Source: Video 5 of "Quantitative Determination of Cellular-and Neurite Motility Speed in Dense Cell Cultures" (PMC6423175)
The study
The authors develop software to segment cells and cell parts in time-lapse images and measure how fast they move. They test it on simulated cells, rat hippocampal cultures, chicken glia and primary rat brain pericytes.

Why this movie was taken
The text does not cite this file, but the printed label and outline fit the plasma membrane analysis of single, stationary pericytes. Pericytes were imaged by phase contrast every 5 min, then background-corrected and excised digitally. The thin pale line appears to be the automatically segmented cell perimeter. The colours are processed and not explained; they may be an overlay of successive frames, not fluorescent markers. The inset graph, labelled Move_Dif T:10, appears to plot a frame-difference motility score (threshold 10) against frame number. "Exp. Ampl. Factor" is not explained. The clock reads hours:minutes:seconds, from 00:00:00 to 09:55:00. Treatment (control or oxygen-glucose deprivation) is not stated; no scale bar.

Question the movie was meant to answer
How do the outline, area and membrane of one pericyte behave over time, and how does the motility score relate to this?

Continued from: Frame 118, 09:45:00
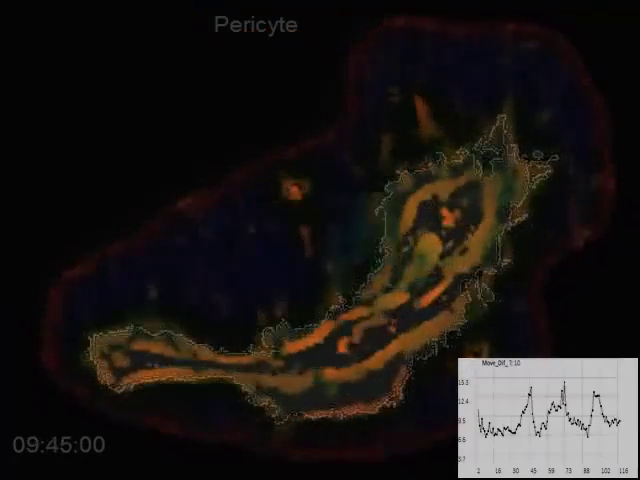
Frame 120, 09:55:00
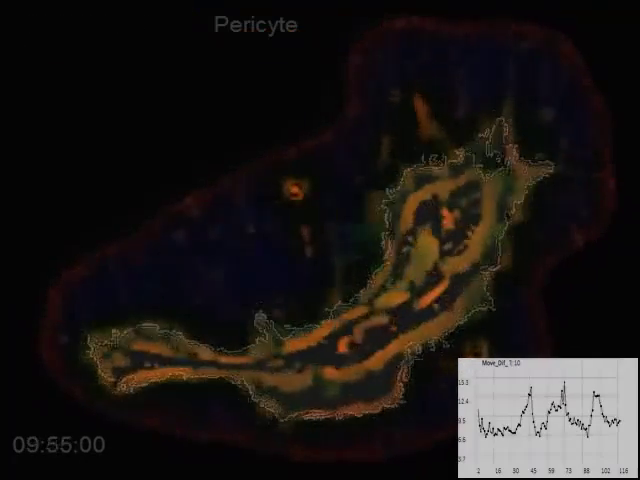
The pericyte ends the recording still partly relaxed, shifting its margin locally around a body that remains under tension; its area no longer grows. On the outer flank, the edge advances past a ragged spur and by 09:50 forms a broader, angular margin, probably lamella caught on a new adhesion. Where body meets process, the concave edge narrows from a low lobe into a short, knob-tipped projection by 09:50; this could be a protrusion or a remnant still tethered as membrane beside it withdraws.

The fan's inner edge stops advancing and draws in slightly below its corner. The concave-side band rejoins through the bend by 09:50, so cable loosening is uneven and reversible. The neck oval tapers further, leaving a nucleus unproven. The last image adds almost nothing to the one before it.

The motility trace has already ended, as expected if it runs about 15 minutes ahead of the images. Allowing for that lead, its peaks accompany contraction (images at about 03:45 and 07:55–08:20), respreading (about 05:10) and reorganisation during expansion (about 06:00). It therefore reports how much the cell changes between frames, not its area or direction of change.

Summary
This cultured brain pericyte reshapes by balancing edge protrusion against inward pull, probably actin polymerisation against adhesion-anchored actomyosin. Over ten hours its body and long process stay in place while the fan and flanks change repeatedly. Until about 03:00 it remodels locally, trading spikes, notches and lobes at nearly constant area. From about 03:30 to 03:50 it contracts, losing about a third of its area by narrowing while keeping most of its length, and two lengthwise bands form. It stays narrow, loosens from about 04:50, then respreads abruptly between 05:05 and 05:15; the expansion label follows at 05:25. By 05:55 it is back to its starting area, and it consolidates this shape until about 07:30. A second contraction, labelled at 07:50, reorganises the interior first and withdraws fan extensions mainly from 08:10 to 08:35. It removes only about a fifth of the area, and more slowly. Thin margins spread again from about 08:50, while paired bands still enclose the body at 09:55. Meanwhile, after about 06:10, the long process roughly doubles in width. The cell therefore contracts twice, recovering fully the first time and partly the second. A follow-up study also shows a contraction–expansion cycle in a single cultured rat pericyte (PMC6906154).

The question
The movie answers this largely, for one cell. The outline changes through local gains and losses, plus two larger narrowing phases: compare 00:00 with 03:50, 05:55 with 03:50, and 08:05 with 08:40. The printed motility trace must be read with care. It runs about 15 minutes ahead of the images, and it stops near 09:30. Its plotted peaks at 03:30, 05:00, 05:45 and 07:45–08:10 match fast change in the images at about 03:45, 05:10, 06:00 and 07:55–08:20. Aligned this way, it follows frame-to-frame change closely, including internal rearrangement. Contraction and expansion both raise it, and it is lowest when the cell is still, whether narrow (about 04:05) or broad (before 03:00, and about 07:35). It thus reports the amount of change, not size or direction. Segmentation errors, unstated treatment and having one cell limit the answer.

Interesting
1. Interior contrast starts changing faster before clear area loss, at about 03:10 against 03:30–03:35, and at 07:55 against 08:10. Tension may build before adhesions yield. This rests on the images, because the score's own lead comes from misalignment. Confidence is low to moderate, with two events and possible focus changes. Image calcium or RhoA activity with myosin and adhesions, and test myosin or Rho-kinase inhibitors.

2. The pericyte narrows while both ends largely hold, and a similar spindle of paired bands appears each time (03:50–04:25, 09:10–09:55). A reusable axial cable system could explain this. The recurrence is fairly secure; its composition is not. Label actin and the nucleus, measure traction forces and cut one band by laser.

3. Respreading returns to former spikes and prongs (05:10–05:15, 08:50–09:45), and a streak remains outside the fan at 09:55. Retraction fibres guide respreading after cell division (PMC7614879) and may preserve adhesive tracks here. Confidence is moderate to low, since segmentation could recapture faint membrane. Check raw images with a membrane dye and adhesion marker, then erase tracks by laser.

